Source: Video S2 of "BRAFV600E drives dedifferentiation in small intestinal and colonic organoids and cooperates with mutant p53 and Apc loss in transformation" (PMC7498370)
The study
The authors grow organoids from the small intestine and colon of mice carrying conditional alleles for the cancer mutations BRAF V600E and p53 R172H. 4-hydroxy-tamoxifen activates a Cre recombinase under the Villin promoter (Villin::CreERT2), which switches the mutations on. They compare how organoids from the two tissues respond to the mutations, alone or combined.

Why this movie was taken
It follows colonic (COL) organoids live at days 1-6 after induction; a companion movie shows small intestinal ones. Three panels side by side, as labelled: left, control; middle, BRAF V600E (V600E); right, BRAF V600E plus p53 R172H (V600E p53mut). The exact genotype and treatment of the control are not stated. The images look like transmitted light, with no fluorescent marker. One frame every 4 h; the clock in each panel starts at 0 when recording begins, not at induction, and runs to about 108 h. Scale bars 250 µm.

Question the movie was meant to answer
How do the size, shape and integrity of colonic organoids change over several days in each of the three conditions, and do the conditions differ?

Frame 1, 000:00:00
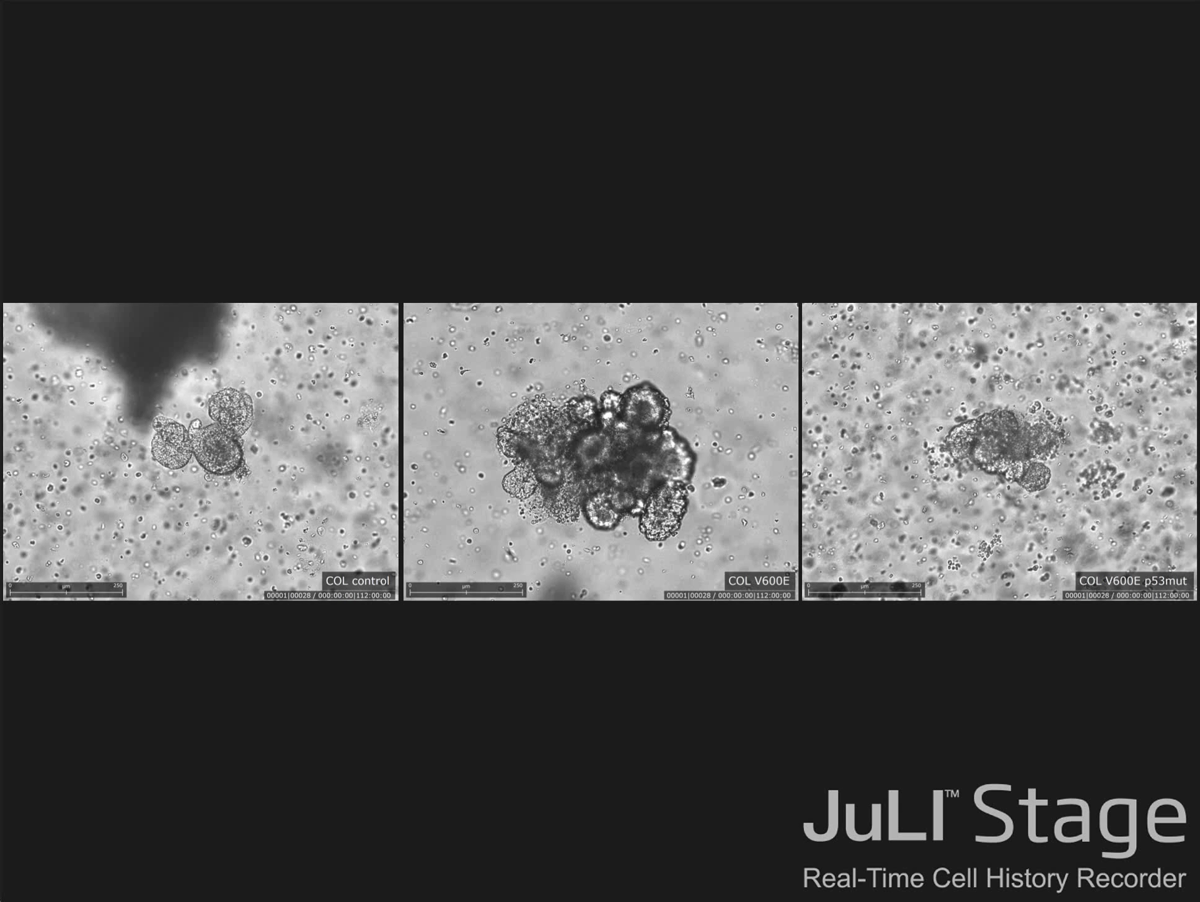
These are colonic organoids: closed sheets of epithelium, probably held in a basement-membrane gel, in which stem and progenitor cells divide, their progeny differentiate, and dying cells are shed. Colonic crypts lack classical Paneth cells, so colonic organoids generally rely on Wnt and other niche factors from the medium. BRAF V600E drives MEK-ERK signalling without upstream growth-factor input. In gut epithelium this can promote proliferation, but strong ERK output can also drive stem-cell loss, differentiation or disintegration: a doxycycline-induced BRAF V600E transgene destroyed mouse intestinal organoids within 1-2 days (PMC6606648). p53 R172H disables much of the stress checkpoint that could enforce arrest or death, so the double mutant asks whether p53 shapes the response to BRAF.

Recording starts about a day after induction, so the mutations may already have acted. The control epithelium forms three small, rounded, joined lobes with mostly continuous outlines. The V600E structure is far larger, roughly 440 µm across, with many thick-rimmed lobes around a dense core, where overlapping tissue or retained dead cells block light; one flank is a granular mass of small round cells, with two faint smooth lobes at its far end. The double mutant is a smaller, granular cluster fringed by loose round cells, with separate islands of similar cells nearby, suggesting shedding or death, or incomplete assembly after plating. Because starting sizes differ and each condition shows one main structure, each is best judged against its own beginning.

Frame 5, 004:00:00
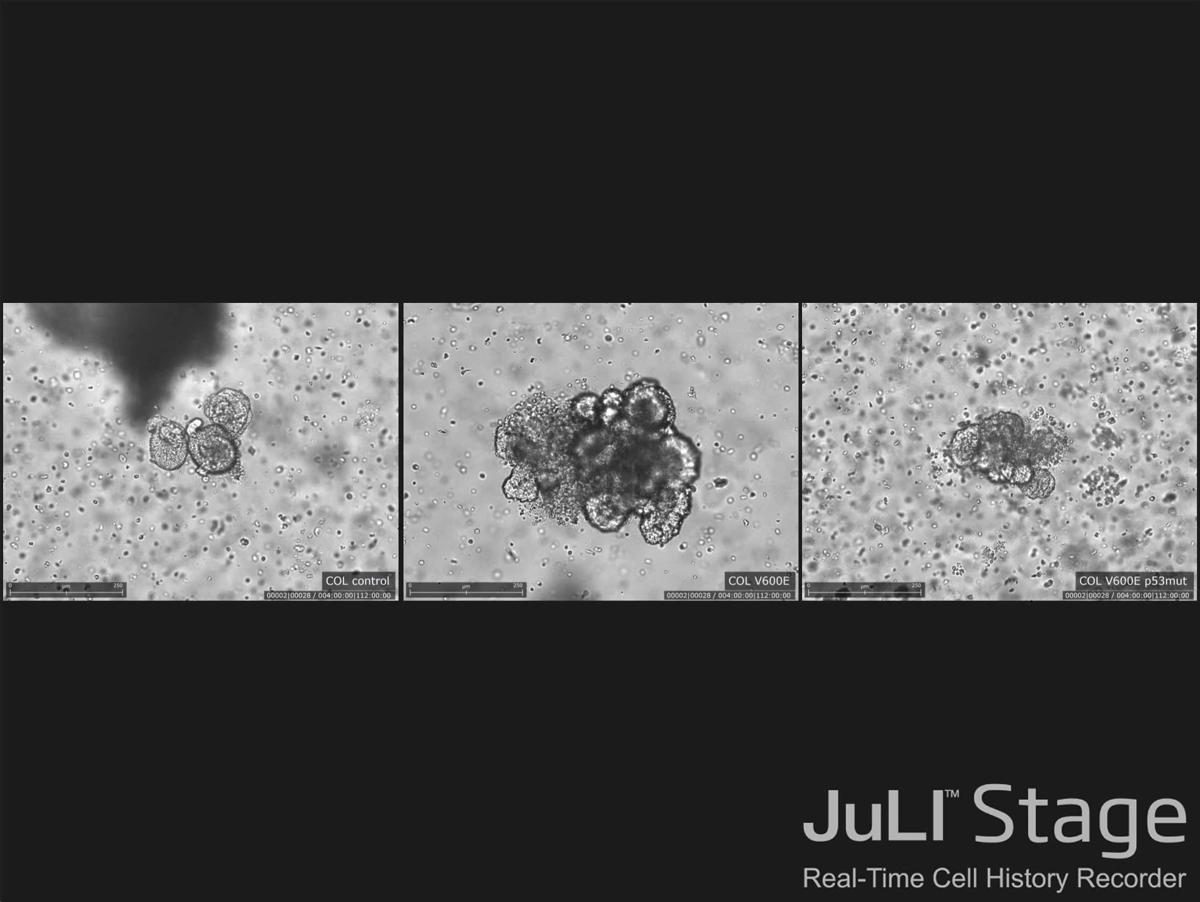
All three epithelia keep their basic architecture over these four hours, with modest local remodelling. The control's three lobes keep nearly the same diameter while their rims darken, which could be a slightly thicker wall or a small focus shift. The clearest change is a tiny bright bud wedged between the lobes, which enlarges. A change this quick fits fluid entry or sheet bending better than many new cells, since only a fraction of cells would divide in this time.

The V600E organoid keeps its dense core and thick-rimmed lobes, which bulge further outward, and its projected area rises by about 6%. Its granular flank remains loose, with no clear sign of resealing, so intact epithelium and poorly cohesive or dying cells still sit side by side.

In the double mutant, the lobes on the side facing away from the granular patch and along the lower edge become rounder and better outlined, suggesting that the surviving cells hold together and perhaps enclose small lumens. The loose cells around them persist, so this does not yet show recovery or a p53 effect.

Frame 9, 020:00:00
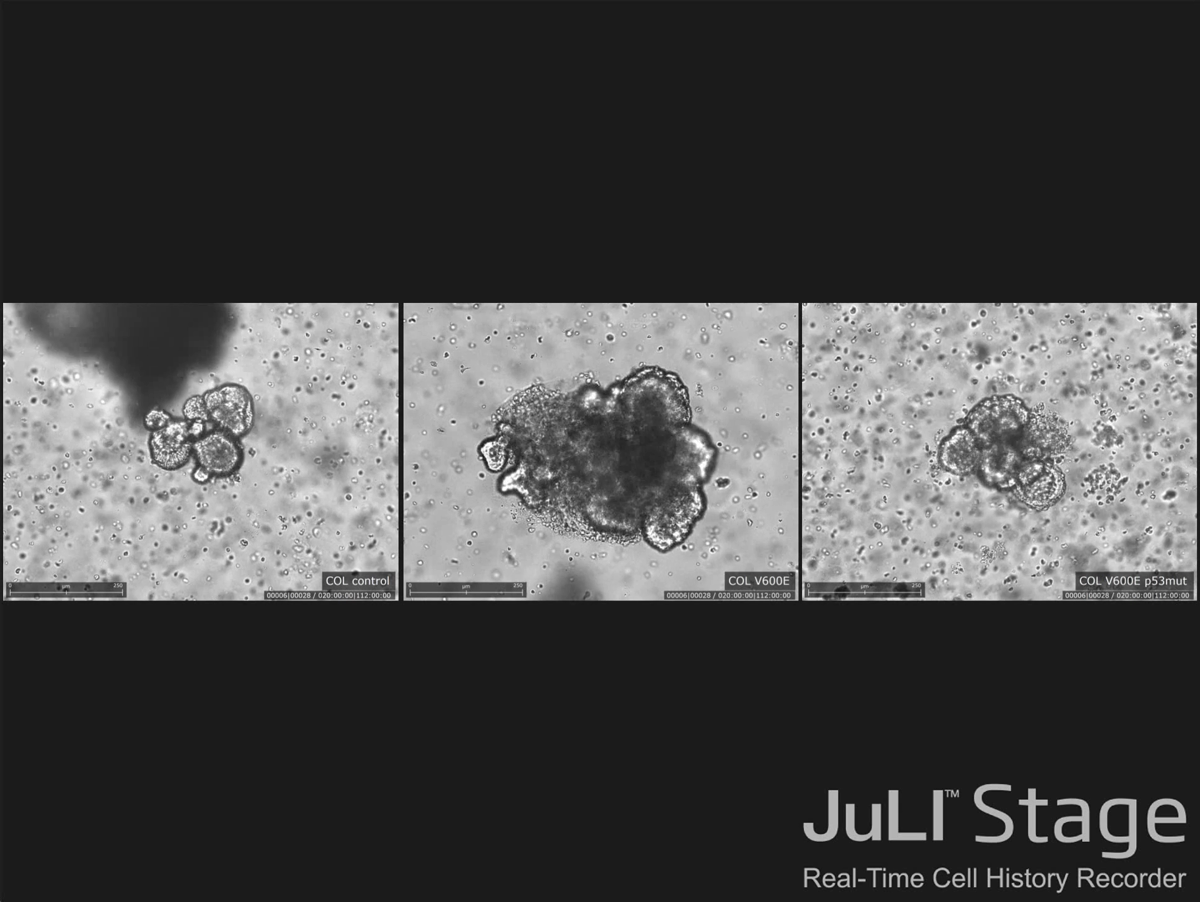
Over these 16 hours all three epithelia remodel outward, and growth by division is now plausible because the interval is long enough for many progenitors to divide. In the control, a bud appears beneath one lobe and another lobe swells beside the uppermost one, both from about 8 h, while small buds already present enlarge and all rims thicken. Local proliferation plus sheet bending could produce them, although some may be small cysts rising into focus.

The V600E organoid widens steadily, from roughly 455 to 530 µm, and its projected area rises by about a quarter. Its lobes broaden and partly merge in outline while the dark core spreads, probably through thicker, overlapping epithelium and retained dead cells. At the far end of its granular flank, two small lobes gain sharp, thick rims, so cohesive epithelium persists there. The granular cells around them now lie within a smooth, curved outer margin, so they may be shed cells held in a pocket of gel rather than a failing wall.

The double mutant consolidates into rounder lobes, and one lower lobe swells to about 100 µm across with a thin wall, suggesting fluid accumulation in a sealed lumen. Loose cells remain alongside. Its area also grows by just over a quarter, so BRAF activation has not stopped expansion in either mutant so far, and a p53 contribution cannot be separated yet.

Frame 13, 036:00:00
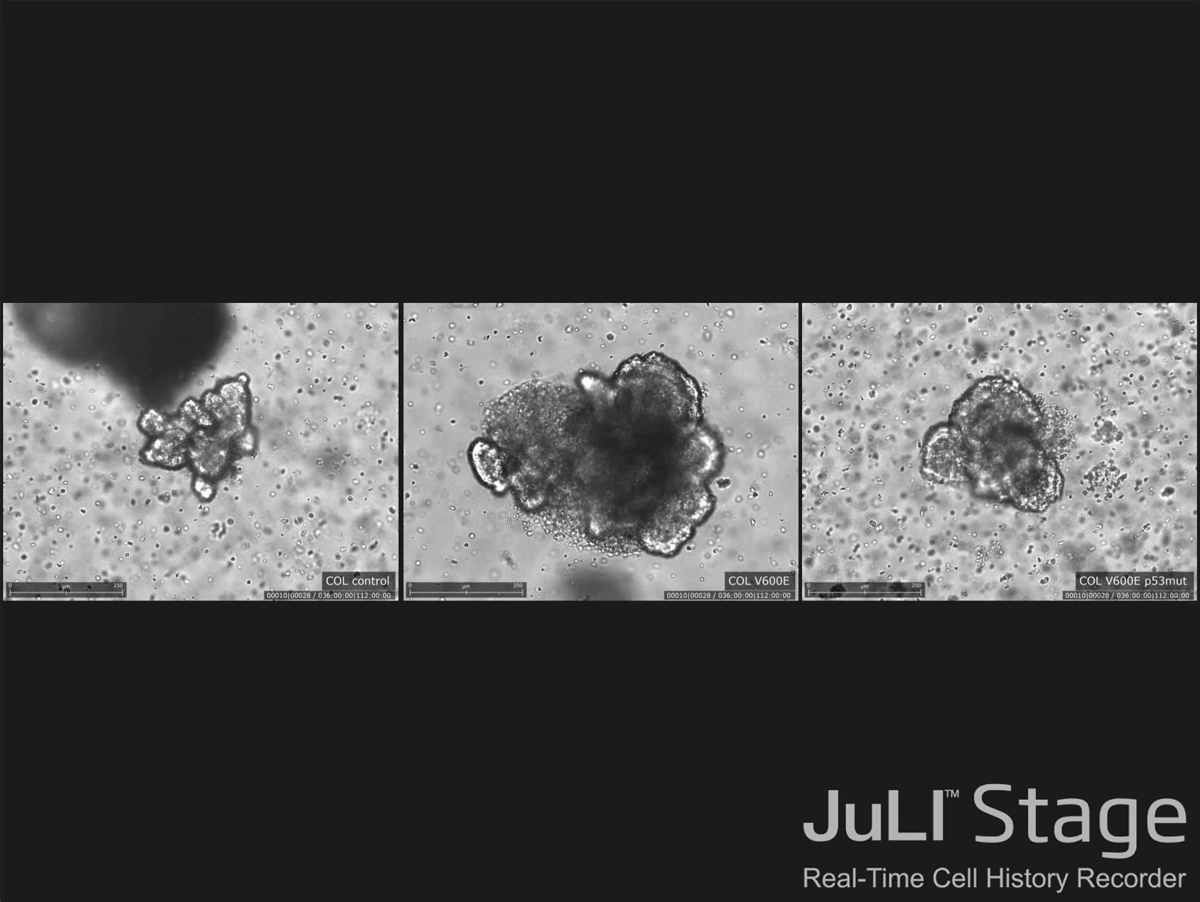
The control epithelium changes shape more than size: its rounded lobes become angular and fold into several short, narrow buds with thick rims. Local division and apical constriction, as in crypt-like budding, could do this, and partial loss of luminal fluid would let the walls crease; in mouse intestinal organoids a 20-80% fall in lumen volume normally accompanies the change from bulged to budded shape (PMC11999871). The new buds make rising cysts a weaker explanation for the earlier ones.

The V600E organoid still expands, from roughly 530 to 565 µm, but its area gain slows to about 19%. Its outer lobes join into a broader scalloped edge. The core darkens and spreads, consistent with thickening epithelium and accumulating shed cells. One far-flank lobe becomes a larger, thick-rimmed pouch and takes over the tip of its neighbour, while the granular tissue between stays loose, so growth and poor cohesion coexist.

The double mutant gains about 30% in area and widens from about 280 to 320 µm: its upper dome and side lobe swell. Its thin-walled lower lobe peaks near 24 h, draws in slightly by 28 h with a thicker wall, then refills with darker contents, so its lumen probably lost some fluid before the wall grew again. The granular cells persist on one side only. Both mutants keep growing, so mutant p53 is not yet shown to be needed.

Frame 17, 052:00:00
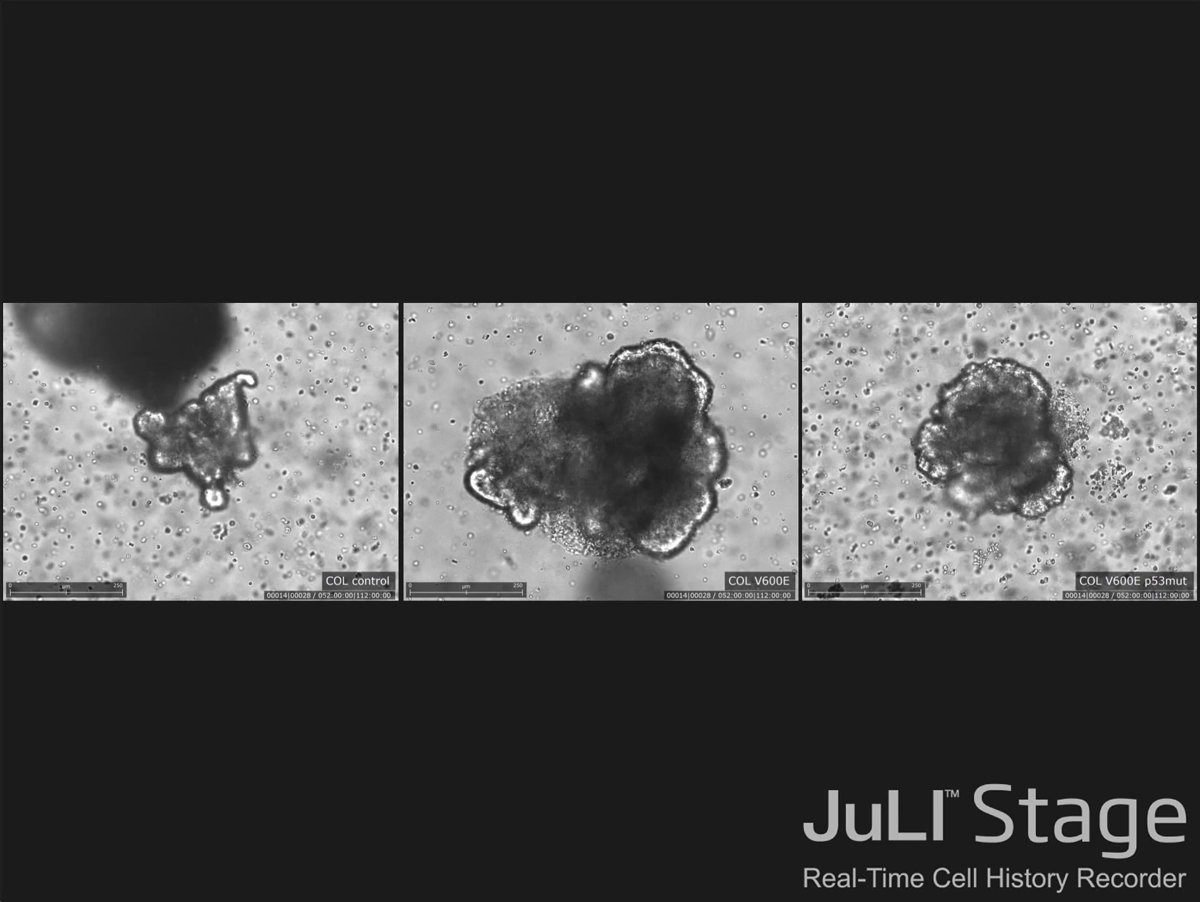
The double mutant shows the fastest event. Its side lobe swells to about 165 µm tall by 44 h, then collapses within four hours to a thick-rimmed bud about 110 µm tall. That is too fast for cell loss alone and suggests sudden loss of luminal pressure. Only a short row of small cells or fragments lies along the withdrawn edge, and loose cells fringed this lobe earlier. The boundary between lobe and main body already looks fainter at 44 h, and the main body enlarges and darkens, so the lobe may have emptied into a shared lumen; in MDCK and pancreatic epithelial spheres, lumens fuse under hydrostatic pressure (PMC12238380). A leak into the gel remains possible. Total area stalls only during the collapse and rises by nearly half over the interval, with the width going from about 320 to 355 µm, so the collapse is local.

The V600E organoid grows more slowly, by about 12% in area and from about 565 to 580 µm across, mainly because its upper lobe pushes outward. Its core darkens further, and the remaining far-flank lobe rounds up into a second, thick-rimmed bud beside the pouch. Granular tissue persists, so gaps in cohesion remain.

The control enlarges only slightly. Its folds smooth into a compact central body with a few narrow corner buds, one of them hooked, suggesting that neighbouring buds merge while others elongate.

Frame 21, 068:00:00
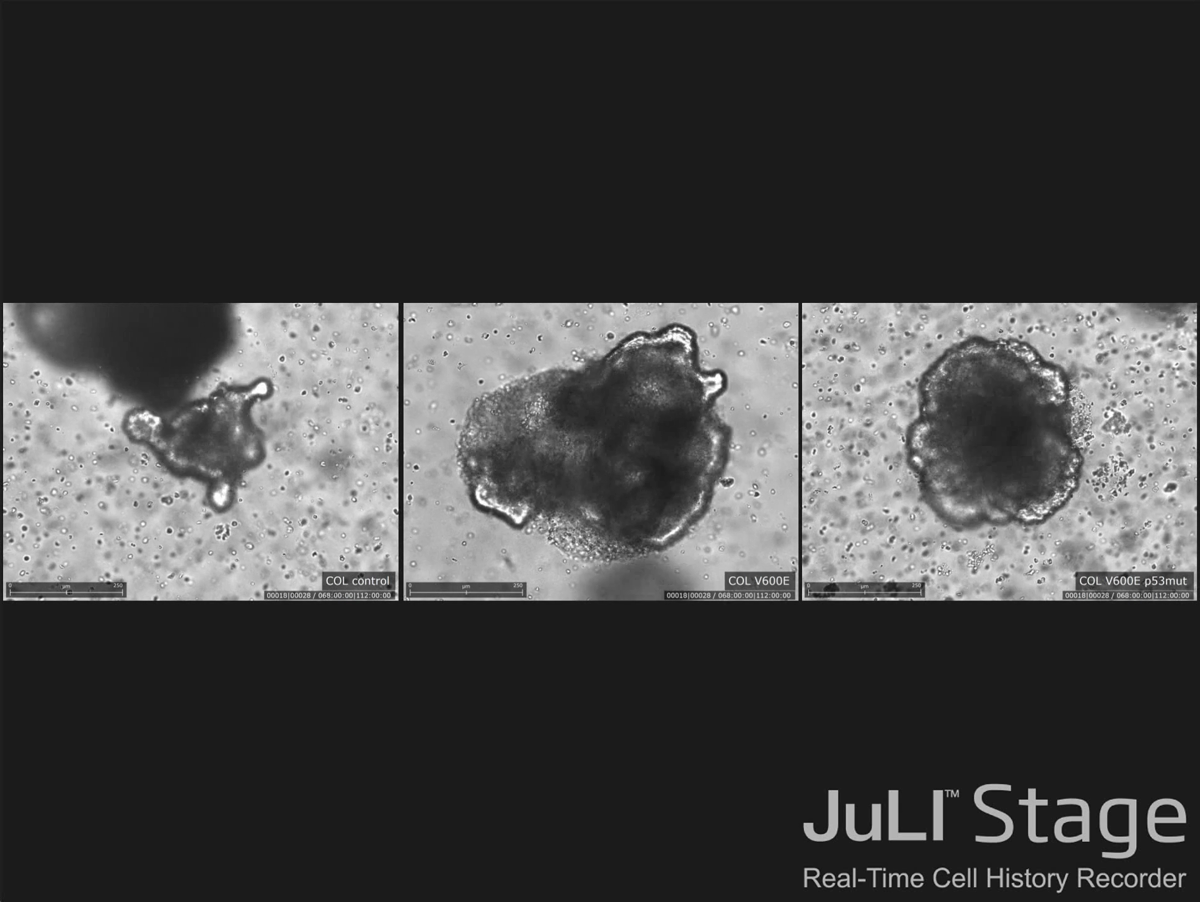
The double mutant remains the fastest-growing for its size, gaining about 30% in area against 8% for V600E. It widens steadily from about 355 to 390 µm and lengthens even more, from about 350 to 425 µm, while the clefts between its lobes fill and the collapsed side lobe joins one rounded, scalloped edge. Continued division plus pressure in a shared lumen could open the folds. The core darkens rather than clearing, so thicker epithelium and retained dead cells probably add to the bulk. Continued expansion argues against a lasting leak.

The V600E organoid grows slowly, to about 605 µm, but its epithelium begins budding: a bulge on the outer edge opposite the granular flank, first visible near 56 h, develops a narrow neck and thick-rimmed tip by 64-68 h. Localised proliferation and sheet bending are likely. Its two far-flank buds join into one angular pouch, while the granular tissue stays loose within its curved margin.

The control span increases mainly because its corner buds extend outward; the hooked one straightens into a club, and the central body stays compact.

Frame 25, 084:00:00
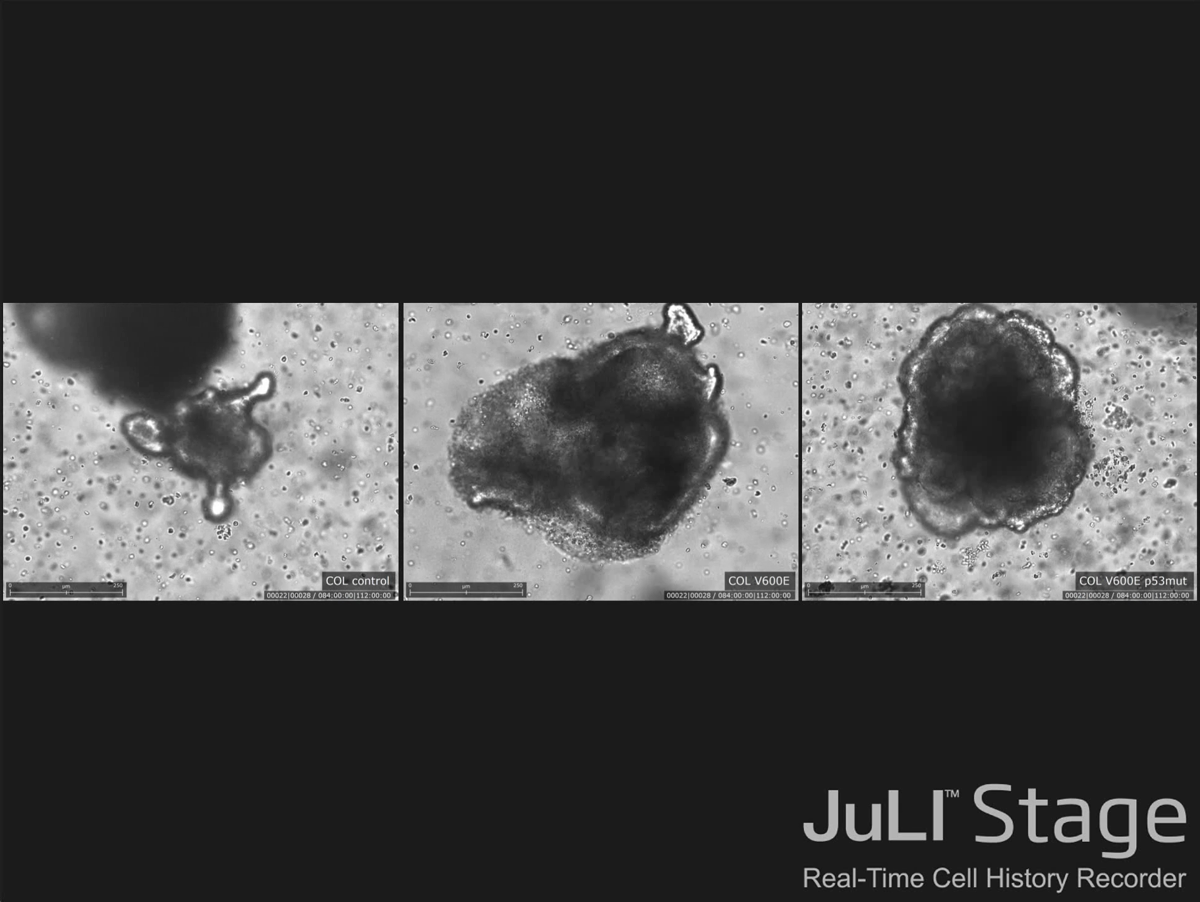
The double mutant keeps expanding fastest for its size, from about 390 to 435 µm wide and from about 425 to 515 µm long, with its upper dome advancing until it reaches the field edge. Its scalloped rim stays mostly continuous as the dark core broadens, so division and retained cells probably add bulk while luminal pressure stretches the sheet. There is no sign of another collapse.

The V600E epithelium is redistributing more than growing: it reaches about 630 µm across, but its area rises by only about 5%. Its upper lobe narrows at the base and becomes a protruding bud on a pinched neck, probably through local proliferation and tightening of the sheet. The neighbouring bud flattens against the body, and the far-flank pouch shrinks to a remnant, mostly after 76 h. The bright-lined rim along the lower outer edge also fades, and by 84 h small round cells or particles line it, so cohesion there may be failing. Particles in the surrounding gel stay sharp, which argues against a field-wide focus shift, but the thickening organoid could still blur its own edge.

The control body changes little, but its buds mature: one becomes an elongated pouch with a visible interior and another gains a narrow stalk and rounded tip. Budding therefore does not require BRAF activation if the control lacks it, whereas bulk expansion remains much stronger in the double mutant.

